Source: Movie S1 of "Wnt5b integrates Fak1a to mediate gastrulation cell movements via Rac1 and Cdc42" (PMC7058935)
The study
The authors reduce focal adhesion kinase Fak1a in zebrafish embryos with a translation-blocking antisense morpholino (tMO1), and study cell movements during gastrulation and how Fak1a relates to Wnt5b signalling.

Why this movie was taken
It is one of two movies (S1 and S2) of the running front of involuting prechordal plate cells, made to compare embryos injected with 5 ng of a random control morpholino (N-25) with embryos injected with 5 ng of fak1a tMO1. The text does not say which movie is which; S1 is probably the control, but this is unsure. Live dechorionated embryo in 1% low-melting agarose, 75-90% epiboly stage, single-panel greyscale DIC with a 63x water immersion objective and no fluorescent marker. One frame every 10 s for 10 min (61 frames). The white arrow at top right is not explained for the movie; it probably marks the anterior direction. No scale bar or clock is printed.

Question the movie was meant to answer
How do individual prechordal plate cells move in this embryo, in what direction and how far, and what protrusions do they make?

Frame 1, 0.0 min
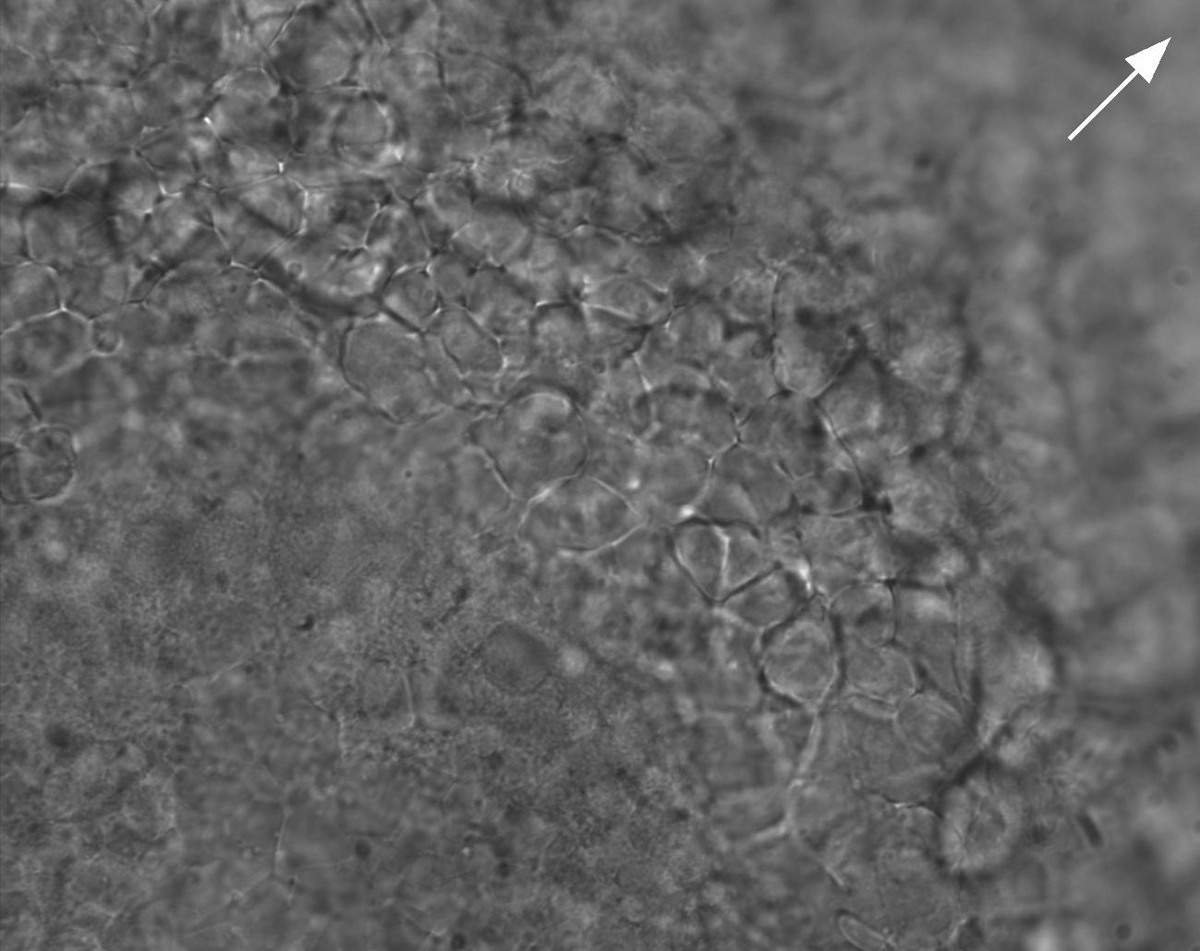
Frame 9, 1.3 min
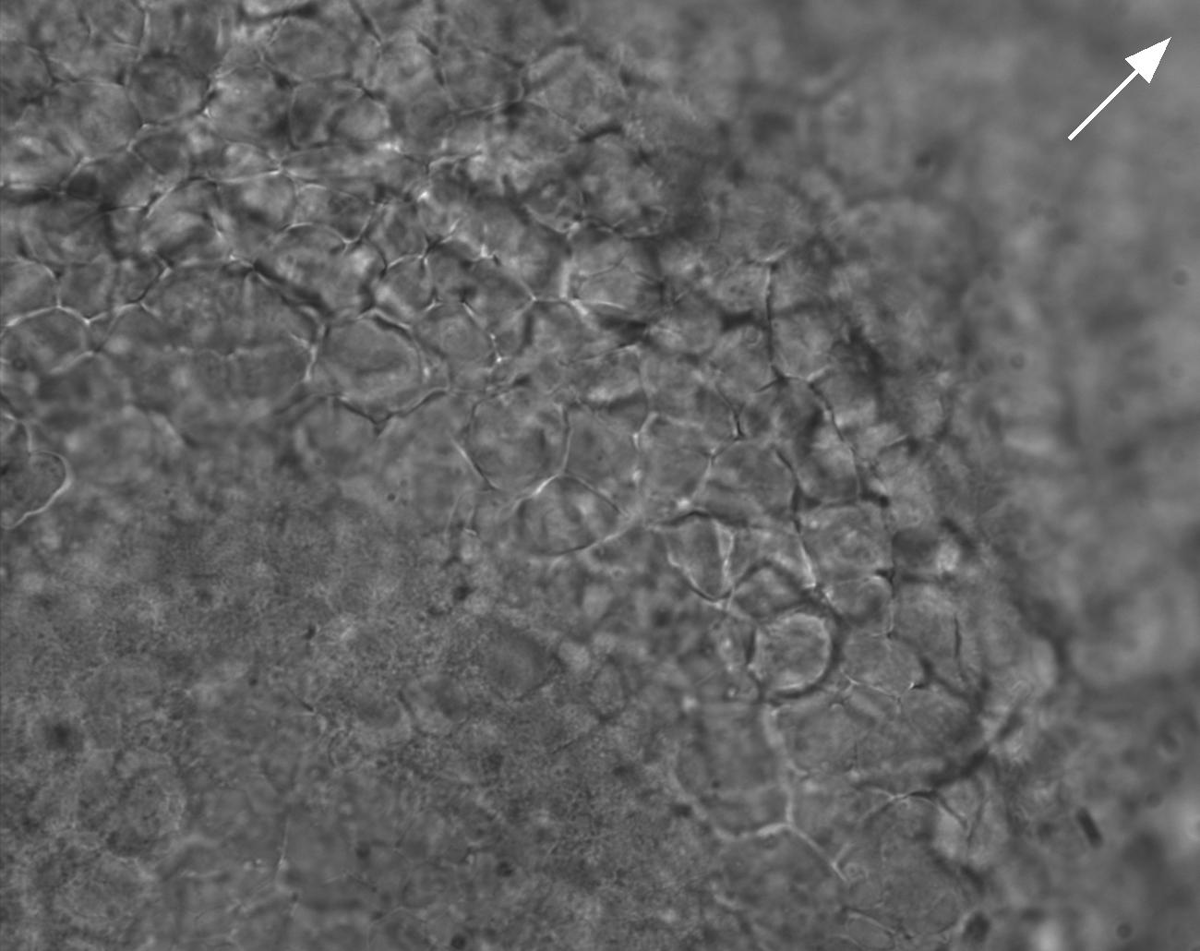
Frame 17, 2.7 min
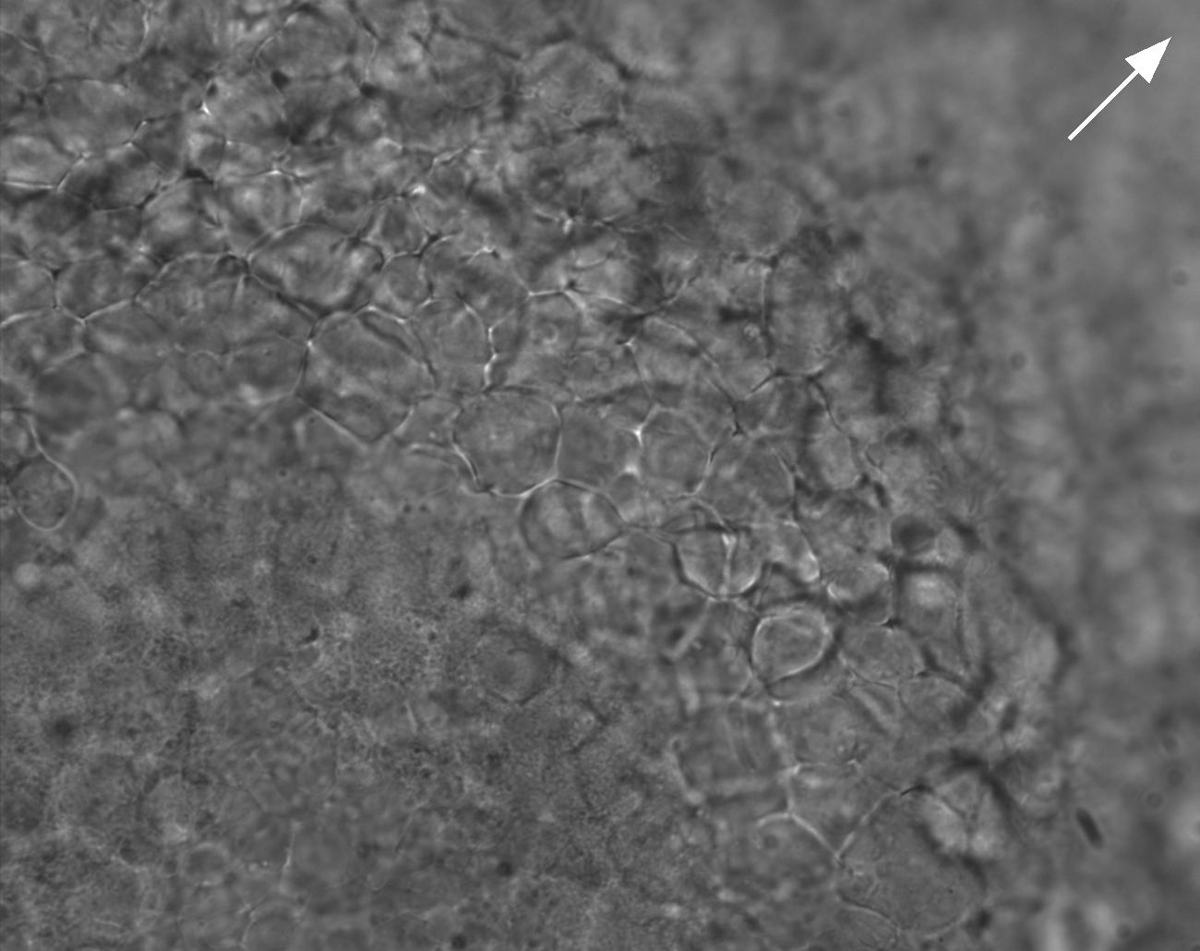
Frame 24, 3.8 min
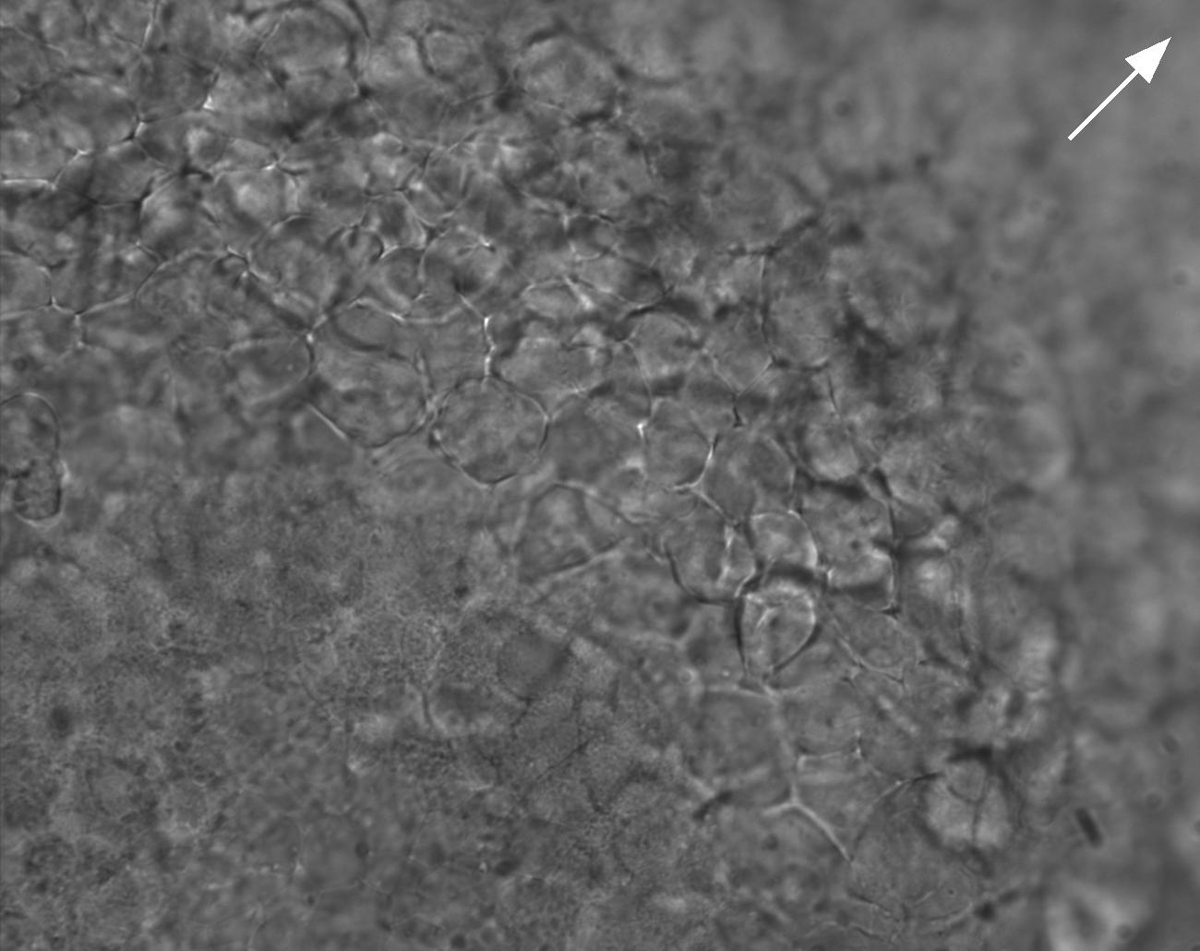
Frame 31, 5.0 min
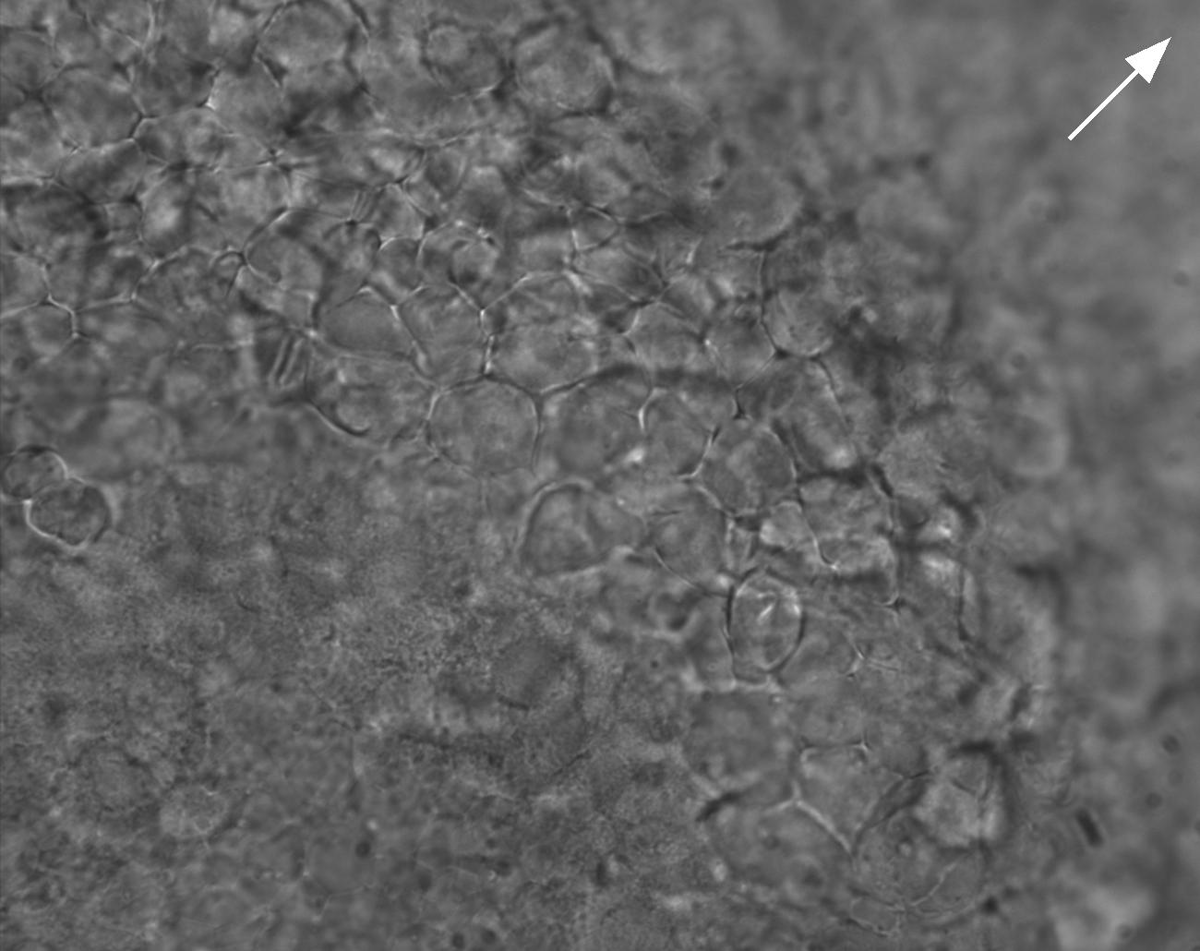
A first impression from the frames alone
The narrow band may be an oblique optical slice through stacked layers, not a front seen face-on. Seen: granular surface with few cells lies on the side away from the arrow, then a narrow band of sharp cells, then defocused tissue. Established: in a face-on view of involuting prechordal plate, the bare yolk should lie ahead of the front and followers behind. Here the order is reversed if the arrow marks anterior. Inference: a flat focal plane cutting a curved embryo would pass from yolk through mesendoderm to epiblast, giving this order and no resolvable leading edge. Advance would then partly carry cells out of plane and look slow and oblique. This alternative to Fak1a loss weakens the comparison with the companion movie. A second option is that the arrow does not mark anterior and the yolk-facing edge is the free edge.

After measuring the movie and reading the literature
Movie S1 is an upside-down, mislabelled lateral view
The film supplied as prechordal-plate movie S1 looks back to front because it appears to be the paper's lateral view of one fak1a-knockdown embryo, turned 180 degrees relative to the published figure, so its arrow points away from the side the figure marks as the animal pole.

Three limits come first. A replay of the six cell tracks printed over this field agreed fully in only one of six. No z-stack exists, so the oblique-slice idea cannot be tested. Nothing available shows whether the movie's arrow or the figure's letter is the right way round.

The first reader saw that movie S1 is laid out backwards for a prechordal plate: bare granular yolk behind, a narrow band of crisp cells, then blur on the side the arrow points to. That is correct for this one embryo, and the contrast profile agrees: the grain keeps fine detail, the band is sharpest, the arrow side loses both. The reversed order is absent in 3 of 3 other DIC movies opened.

The figure offers a simpler answer than a slice. Fig 5a contains this field, turned 180 degrees and labelled lateral cells of a fak1a morphant. Near frame 55, 8 of 8 landmarks fall into register at 9.7 px rms, about a tenth of a cell; a mirror image misses by 328 px and the best of 5000 shuffled pairings by 73 px. The landmarks were chosen by eye.

The other files fit this. All 4 DIC movies opened pair with the 4 panels of Fig 5a: S2 is the prechordal control, the file listed as S7 the lateral control, and the file listed as S8 the prechordal morphant. The 2 fluorescence films listed as S3 and S4 resemble Fig 6a and b, which the text calls S5 and S6. So file numbers and text numbers are out of step, and S2 should be compared with the file listed as S8, not with S1.

In the figure's orientation the bare yolk faces the animal pole, as in the one lateral control. That favours the reader's second option over the headline. Against it, the band's motion does not head toward the figure's animal pole. A flat focal plane through a sphere probably adds to the one-sided blur, but supp9 also blurs toward its arrow with a normal order, so blur alone does not explain the reversal, and slowing by slicing is untested.

Separately, the 400 um bar in Fig 5a would make the panel wider than the embryo, and the printed speeds are about ten times those of the nearest study opened (PMC3073981). What is new is a labelling correction for users of these movies, not a biological finding.

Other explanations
1) Oblique optical slice through a curved embryo (first reader's headline). For: focus is lost on the arrow side while the yolk stays near focus, and the band curves around the yolk, as a flat plane would give. Against or limiting: supp9 also loses fine detail toward its arrow (1.39 to 0.47) yet has the usual order, so the blur does not by itself produce reversal. Untestable without z. Contributes to the blur: about 60%. Sole reason for the order: about 10%. That it makes cells look slow is untested.
2) The arrow does not mark anterior and the yolk-facing edge is the free edge (first reader's second option). For: the figure puts 'a' on the yolk side of the same field, and in the one lateral control arrow and 'a' are on the same side, with bare yolk there. Against: cell displacement does not point toward the figure's 'a'; in the turned frame the band moves about 37 px straight down, with 'a' at upper right. About 70%.
3) S1 is a real prechordal front with unusual anatomy or a Fak1a effect. Against: 8 of 8 landmarks place it in the lateral panel, and supp9 fills the prechordal morphant panel. Under 5%.
4) S1 is the right file and the figure panel is mislabelled or misrotated. For: the movie arrow opposes 'a', and the trace replay disagrees. Against: the prechordal morphant panel is already supplied by supp9. About 7%.

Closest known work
PMC7058935 (source, opened): same field in Fig 5a under another label and orientation; the mismatch is not mentioned in the passages read. PMC3073981 (opened; overlapping National Taiwan University address) is the nearest study: DIC of lateral hypoblast and prechordal leading-edge cells in control and ptenb morphants; same two-region comparison. Its morphant prechordal speed, 1.8 um/min (0.03 um/s), is about ten times below the 0.28 um/s printed for fak1a morphants. It does not discuss slicing or movie labels in the passages read. PMC2565064 (opened): 10-min recordings of prechordal and lateral cells 'on focus' in zdia2 morphants; different gene, same design. PMC4339552 and PMC6365057 (abstracts only): prechordal migration under Sin1 loss or Fz7 control. No correction notice was found in one search; one search for focal-plane bias gave nothing close. What is left as new is only the file-to-figure mismatch, a data correction.

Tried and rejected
Replay of the 6 printed traces by optical flow and template tracking: full agreement in 1 of 6, counted against the reading. Possible reasons, untested: traces corrected for drift, different end frame, tracker error (it moved a fixed-looking speck by 23 px). Regional flow: band about 37 px and blurred side about 59 px roughly upward in the movie, yolk 36 px right and 14 px down; this cannot separate out-of-plane motion from slow migration. Mirror and shuffled landmarks rejected. Absolute speeds not computed because the scale bar cannot be trusted. supp6 and supp7 not opened (limit of 5 reached). My first version said most traces agreed in the downward direction; the count is 3 of 6.

